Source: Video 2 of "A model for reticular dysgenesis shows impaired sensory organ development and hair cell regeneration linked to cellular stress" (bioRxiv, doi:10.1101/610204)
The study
The authors use zebrafish carrying mutations in ak2, the gene mutated in human reticular dysgenesis, to ask whether its loss affects the inner ear and the posterior lateral line, a row of small skin sense organs (neuromasts) along the trunk.

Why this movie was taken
It is the control (wild-type) counterpart of a movie of an ak2 mutant, filmed to follow the second primordium (primII), the cell group that forms secondary neuromasts. It is a live confocal recording of the trunk of one anaesthetised, agarose-embedded Tg(-8.0cldnb:LY-EGFP) embryo. EGFP, shown in grey, labels the primordium, neuromasts, interneuromast cells, skin epithelial cells and the lateral line nerve. Blue speckle is not a described marker and is probably a display indicator for empty pixels. Single panel, about 3.5 to 4 days post fertilization, one frame about every 10 min; no clock is printed. The 98 frames would give about 16 h, so exact timing is unsure. Scale bar 50 µm. Orientation is not stated.

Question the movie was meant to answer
Does the second primordium change position along the trunk during this period, and if so, how and when?

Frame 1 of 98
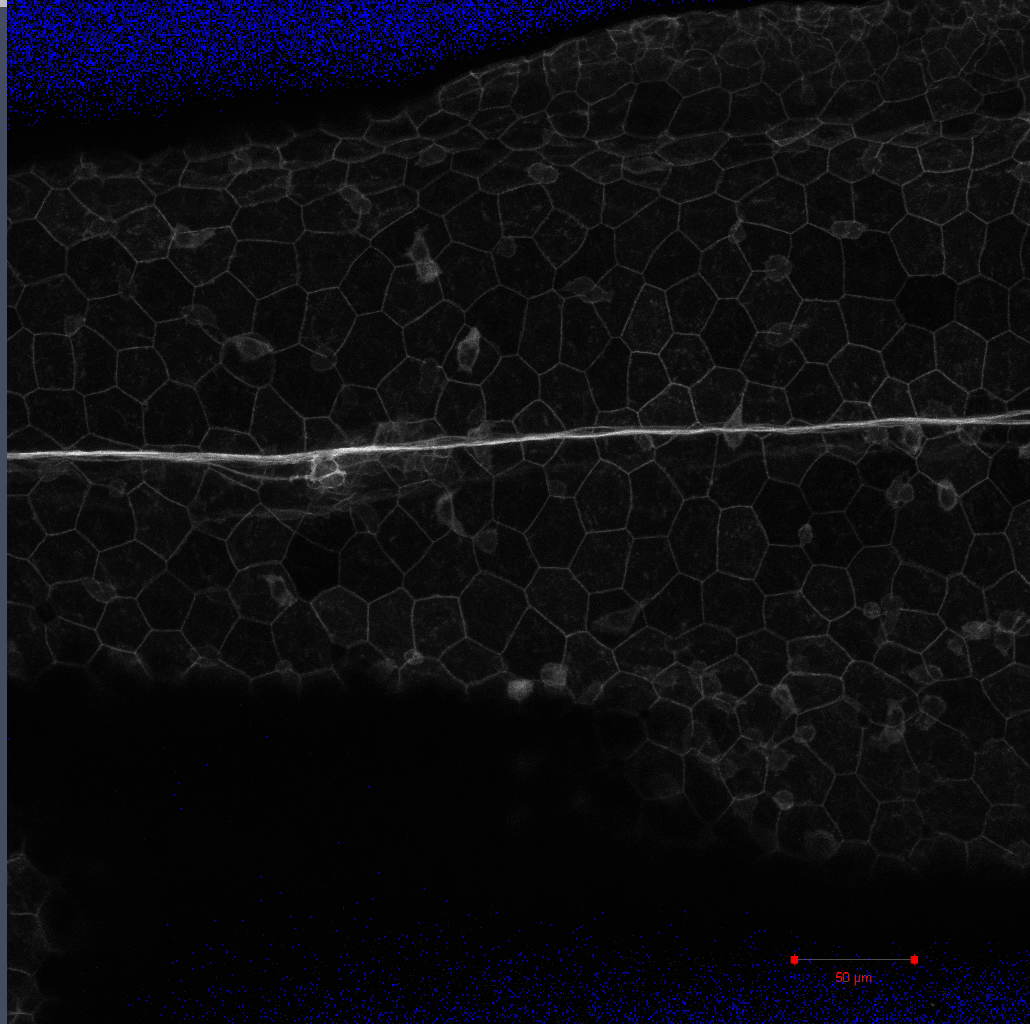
The posterior lateral line is built by migrating cell groups. Known work shows that a first primordium travels from head to tail along the horizontal myoseptum, depositing neuromasts joined by a thin chain of interneuromast cells. Sensory axons and glia accompany it. PrimII follows later along the same route (PMC3957165), depositing secondary neuromasts beside the primary ones (PMC4823859). Chemokine guidance by Cxcl12 through Cxcr4b, and FGF-dependent rosette assembly, are best established for the first primordium. Ak2 balances adenine nucleotides in the mitochondrial intermembrane space, so its loss could plausibly strain cells that migrate, divide and differentiate. This wild-type fish sets the normal pattern of primII movement for comparison.

At the start, the route is already laid down: the lateral line nerve runs as a continuous bundle along the flank, beneath a closed sheet of polygonal skin cells outlined by membrane EGFP. A fine axon branch leaves the bundle and ends in a small knotted arbor just beside it. Directly ahead of the arbor, a dim strip of crowded, small-meshed membranes hugs the nerve for roughly 30 µm and ends about 50 µm from the arbor's centre. Its packing and its place on the route make it the best candidate for primII, much fainter than the nerve, although one frame cannot show that it migrates. The arbor may belong to cells at its trailing end. A faint elongated strand farther from the nerve may be interneuromast cells. Scattered small, brighter cells sit among the skin cells; ionocytes are one guess.

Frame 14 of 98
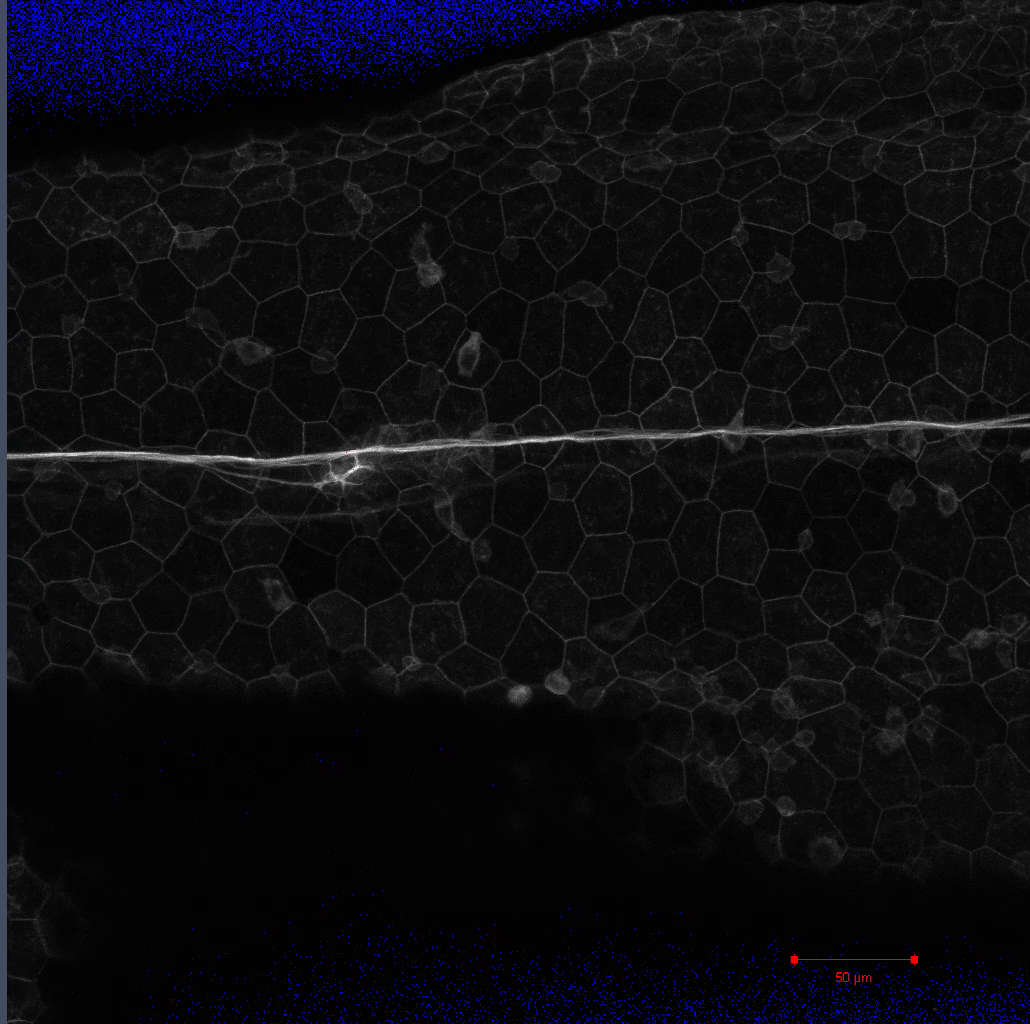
PrimII probably creeps forward while the sensory branch beside it remodels its ending and moves the same way. Over roughly 2 h by the nominal interval, the dim strip of crowded cells along the nerve extends about 10–15 µm past skin cells that keep their places, until its front reaches a small cell that partly hides it. The movement is slow and the cells are faint, so this is a first sign of migration rather than proof.

The arbor changes from a knot of small closed loops to an open, forked shape with short twigs, and its centre gains about 8 µm in the same direction. Terminals probably extend and retract as they sample nearby cells, through local actin and microtubule turnover. A growth cone travelling with the trailing part of primII would move like this; in the first primordium, pioneer axons are guided by the migrating cells (PMC6718271). Local exploration toward a neuromast remains possible. The faint elongated strand looks somewhat better defined, though a slight change in focus could explain this.

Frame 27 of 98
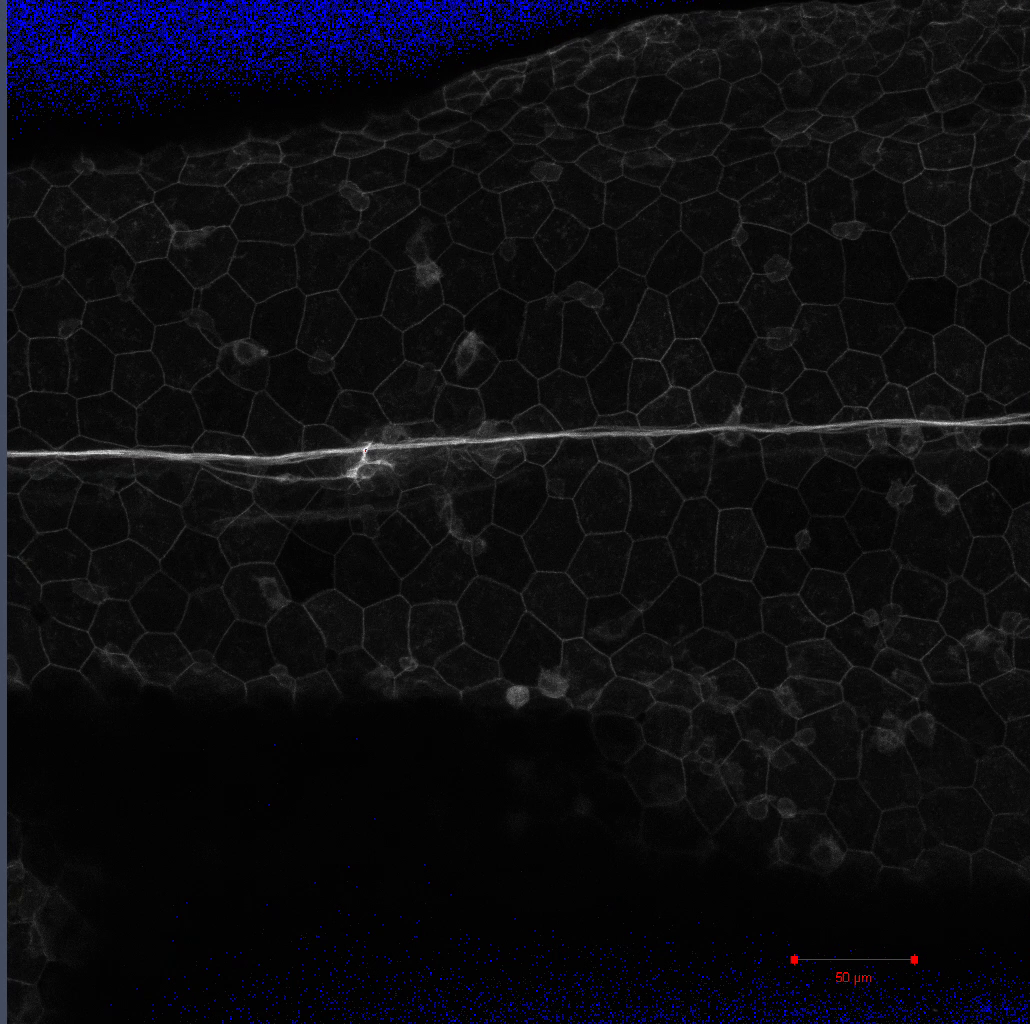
PrimII advances along the nerve, and the sensory ending follows behind it. Over about 2 h, the front of the dim cell strip passes the small cell that hid it and gains roughly 15 µm along the nerve, entering ground that held only skin outlines before. The overlying skin cells barely move, so the cells are migrating beneath the skin rather than being carried with the trunk. The strip lengthens as its front moves, and its cells stay pressed against the nerve, which probably lies beside their guidance path.

The arbor's branched tip shifts roughly 8–10 µm in the same direction, away from where its parent axon leaves the bundle. It gains ground unevenly, sending twigs forward and pulling others back, and a short process now reaches up to the nerve and appears to cross it. This looks like growth-cone behaviour: actin-driven twigs probe, and microtubules probably consolidate those that hold. Because it moves the same way as primII, an axon accompanying trailing primordium cells is the likelier reading, though nothing here shows direct contact.

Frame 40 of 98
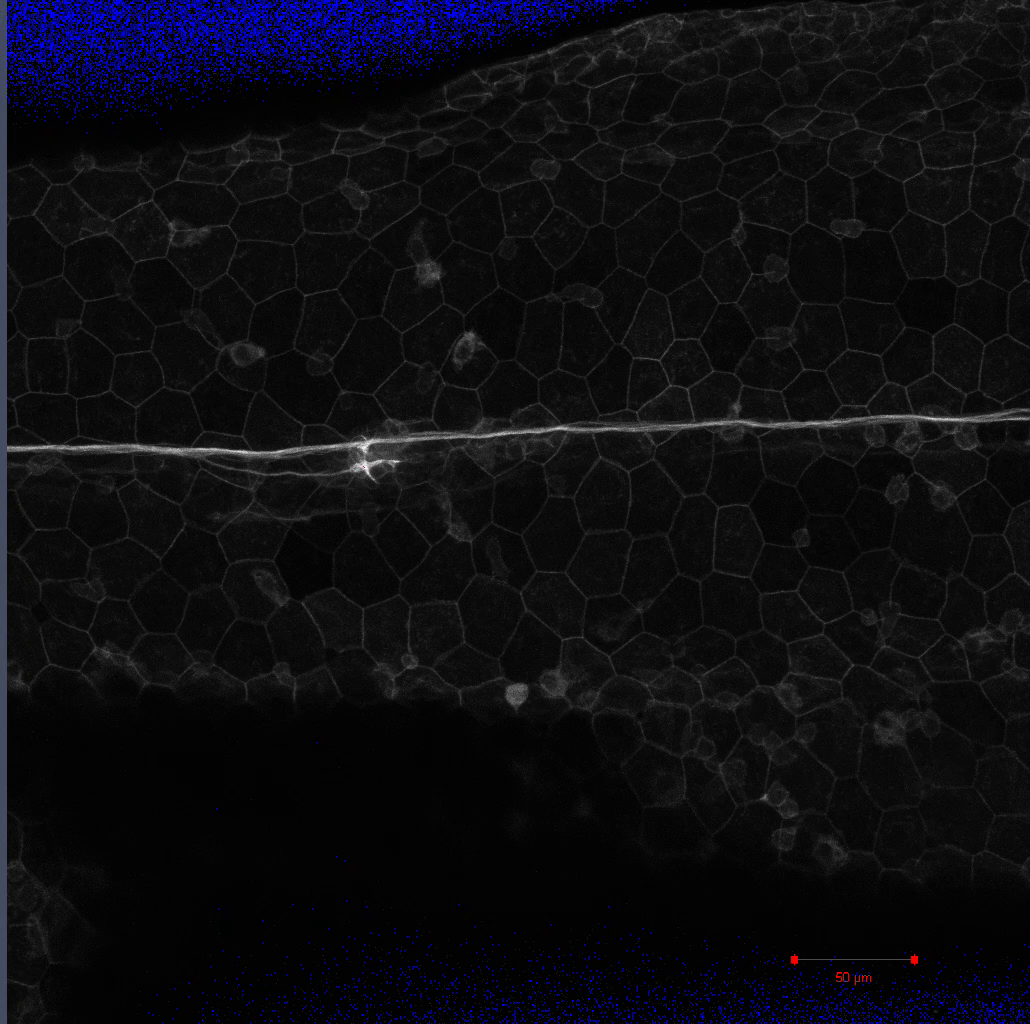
PrimII and the sensory ending part company: the cell group keeps migrating while the arbor nearly stalls. Over about 2 h nominally, the front of primII gains about 20 µm along the nerve as a tapering strip of elongated cells, passing skin cells that keep their neighbours. The arbor's branch point creeps forward by only 2–4 µm, well below its previous advance, so the distance between them widens.

The simplest reading is that the axon has stopped with cells left at the rear of primII, as expected when a primordium deposits a neuromast. The deposited cells themselves are only faint membranes around the arbor, so this is an inference. Twigs still turn over, one reaching away from the nerve midway, and the arbor ends as a brighter, star-shaped hub. The process meeting the nerve persists throughout and looks stouter, so that contact is probably being stabilised as microtubules and membrane fill it, although overlap in depth could mimic true contact.

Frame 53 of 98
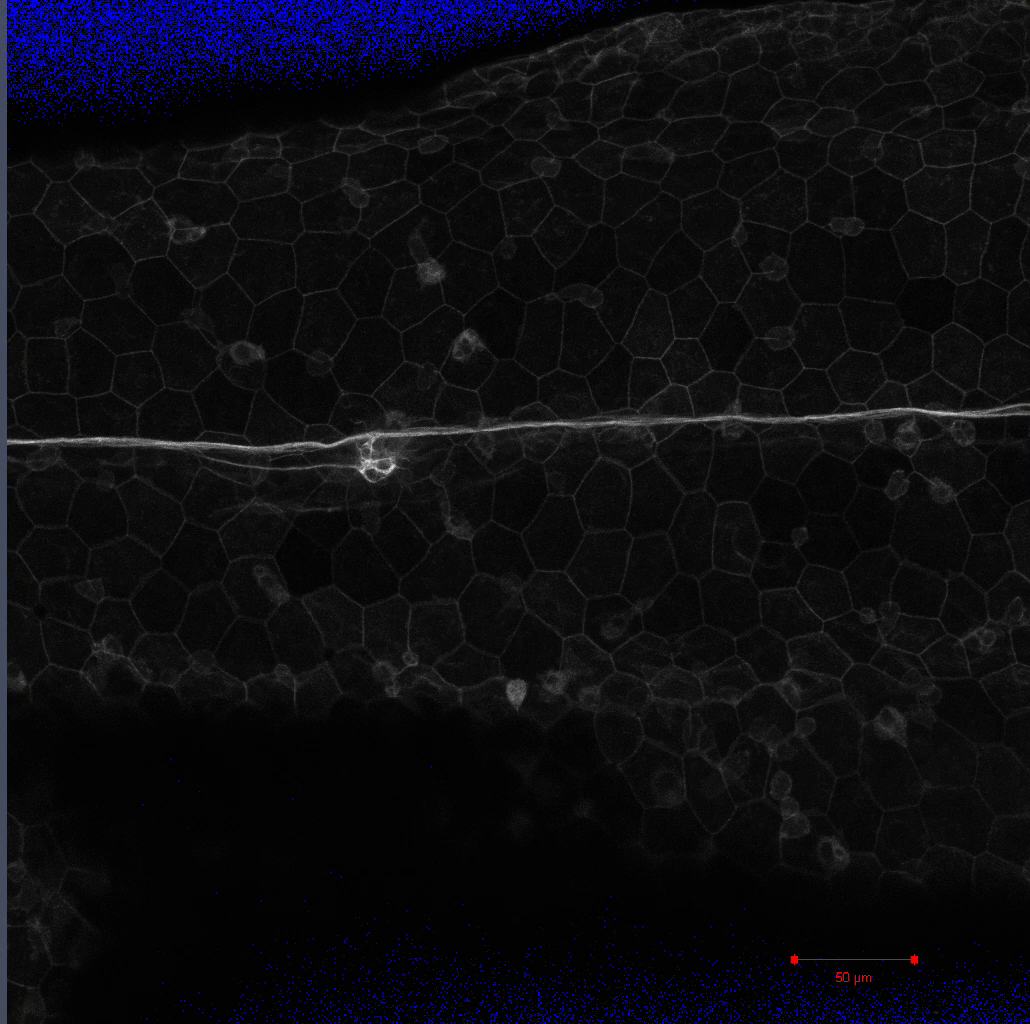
PrimII makes its largest advance so far, while the sensory ending stays behind. In about 2 h nominally, the front of the cell group gains roughly 30 µm along the nerve, near 14 µm/h, and the group thins into a long, streaked band. Its rear also clears out: the stretch just ahead of the arbor loses much of its dim cell signal, leaving a few fine membranes there. Front and rear both move past skin cells that keep their places, which is what collective migration should produce; growth or stretching alone would not empty the rear.

The ending reorganises from a star of open twigs into a compact basket of closed loops, with its hub shifting only 2–4 µm. Membrane-filled branches are probably curling around or between cells too dim to see; in established neuromasts, afferent terminals wrap hair-cell bases in a similar way. A looped knot was also present at the start, so this may be a recurring state rather than final innervation. The link to the nerve becomes longer and finer, so stabilisation by thickening is not supported, and the nerve steps sharply beside the arbor, perhaps from local tension or cells shifting beneath.

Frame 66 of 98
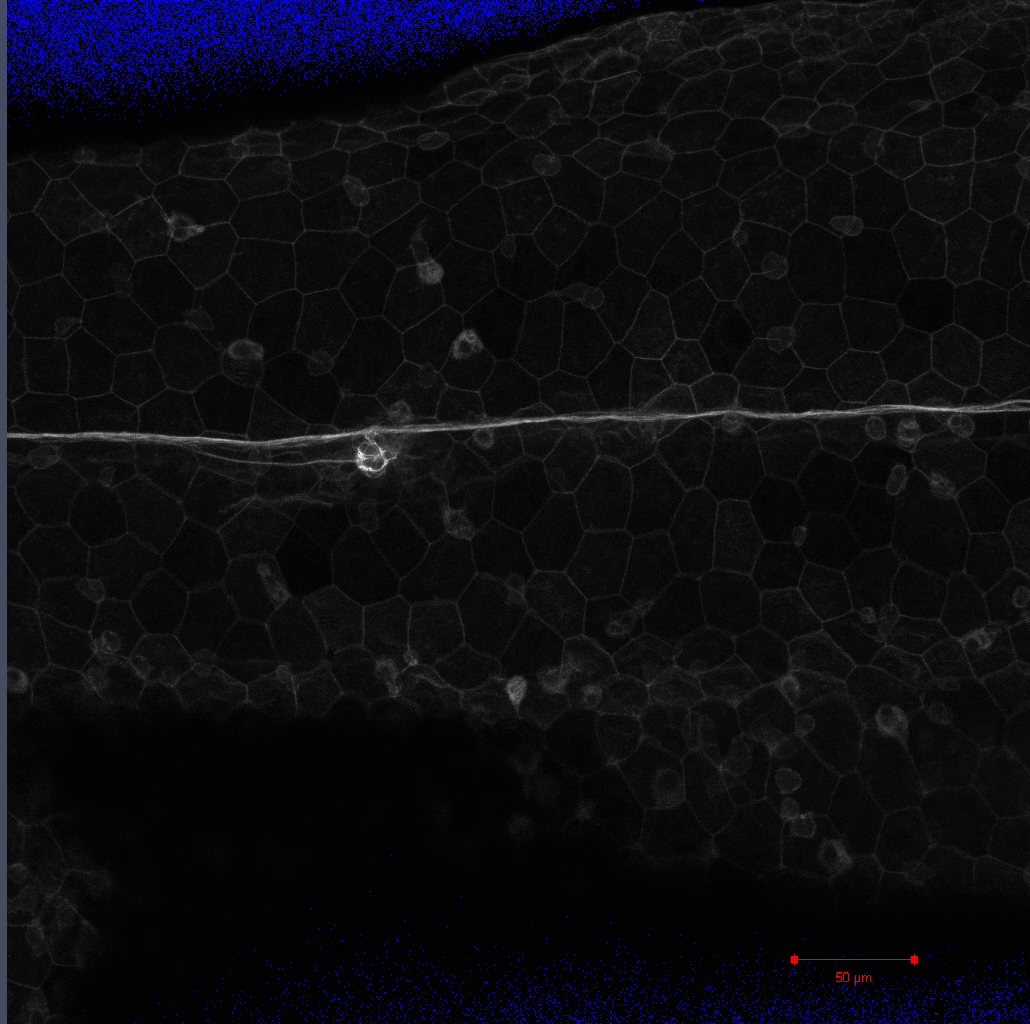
PrimII pauses, and the sensory ending it left behind settles into a closed ring. The front of the cell group, after its fast run, gains almost nothing over about 2 h (under 3 µm against the skin), stopping beside a small cell next to the nerve. The band remains spread along the nerve behind it. A real pause is likely, perhaps while cells regroup or prepare to deposit another neuromast, although the signal is dimmer and the small cell blurs the exact front.

The arbor's loops first reopen into an upright, branched tangle, then close from about the middle of the interval into a rounded basket roughly 12 µm across, which persists with small changes. Its centre shifts only about 3–4 µm, mostly toward the nerve. The terminals are probably wrapping a small cell cluster, perhaps young hair cells in a neuromast. Faint membranes fanning out around the ring would fit support cells, but the hair cells themselves are not resolved. The process linking the ring to the nerve shortens and is no longer distinct, and the nerve's sharp step relaxes early into a smooth bend, so that step was temporary.

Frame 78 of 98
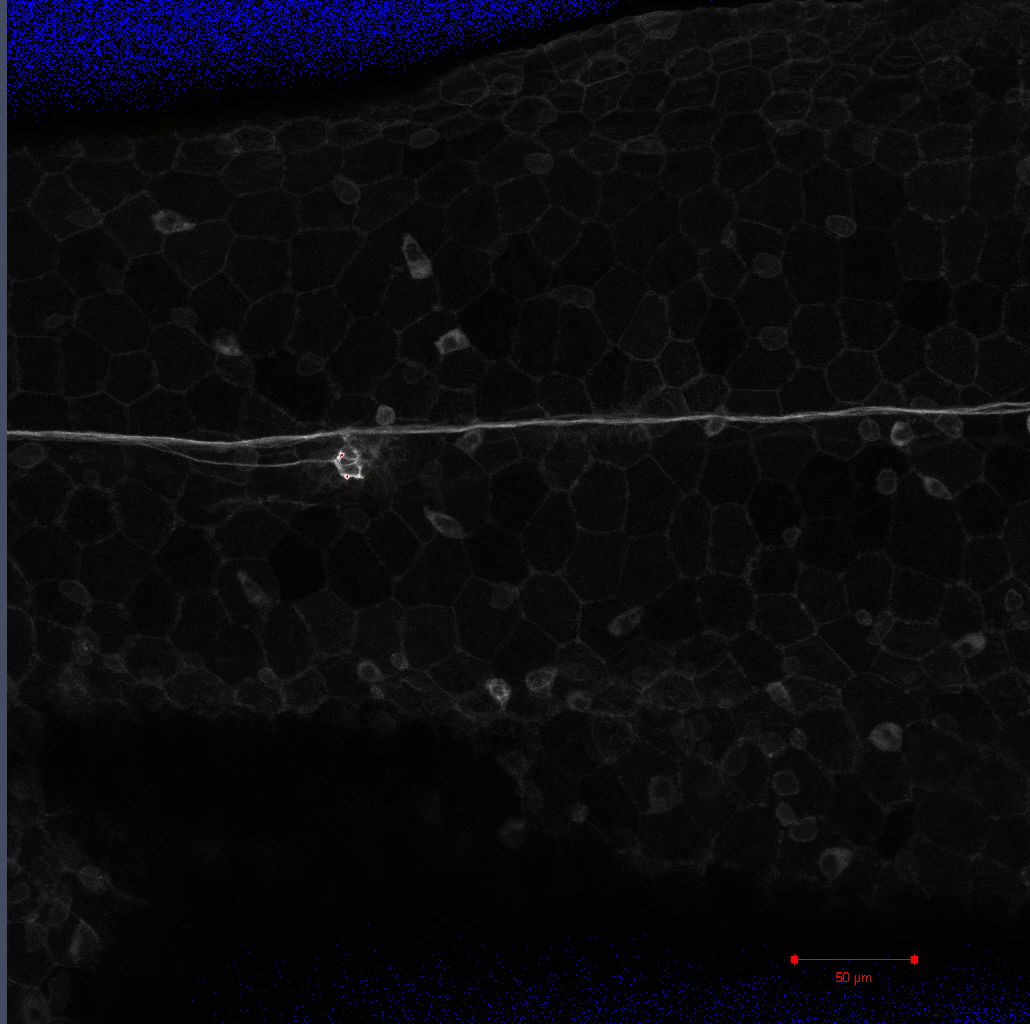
PrimII stays parked while the sensory ending remodels around its own fixed site farther back. Over this interval, about 2 h nominally, the front of the cell group makes no clear gain against the skin above it. Short, comb-like membranes become visible near the front, across the nerve's direction, and fine arcs appear on both sides of the nerve; cells may be tightening into a new cluster there, though a slightly shallower focus could also reveal such detail.

The ring around the neuromast opens into an angular, several-sided basket with short corner twigs, and a fine process again spans the gap to the nerve. The basket probably reflects terminals settling around a few unresolved cells, with local twig turnover continuing. Faint membranes still radiate beside it, consistent with neuromast support cells. The ending shifts about 8–10 µm toward its parent axon, mostly late. Small cells close to the nerve shift about 6 µm the same way and the large skin cells only about 2 µm, so deeper tissue is probably sliding under the skin rather than the axon retreating on its own.

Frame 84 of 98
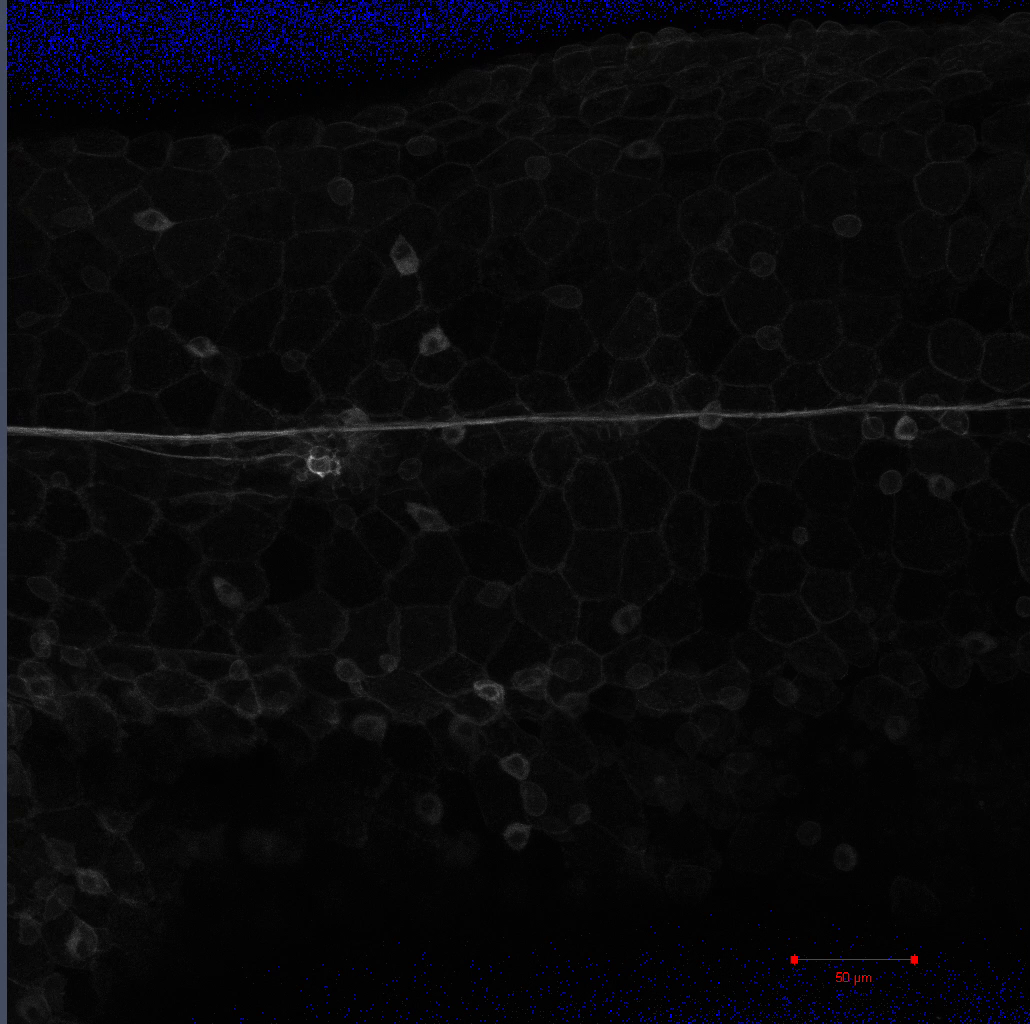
The neuromast and primII both stay where they are while the tissue around them begins to shift. The many-looped basket holds its form for most of the interval, then ends as a dimmer, nearly single ring fringed by short, beaded twigs. Some inner branches may have retracted, but the whole field dims at that last step, so part of the loss may be optical. The link to the nerve again becomes indistinct. Faint membranes around the ring are clearer now and reach the nerve, a halo that fits neuromast support cells, although hair cells remain unresolved.

Farther along the nerve, the comb-like membranes at the front of primII remain visible and gain no ground tailward. The ending drifts about 11 µm toward its parent axon; a small cell above the nerve moves as far, large skin cells below it only about 2–3 µm, and distant skin slightly the other way. This uneven drift means the trunk is deforming, not that sensory cells are crawling. Skin borders also look ragged and double in places, which could be tilt or an early sign of strain.

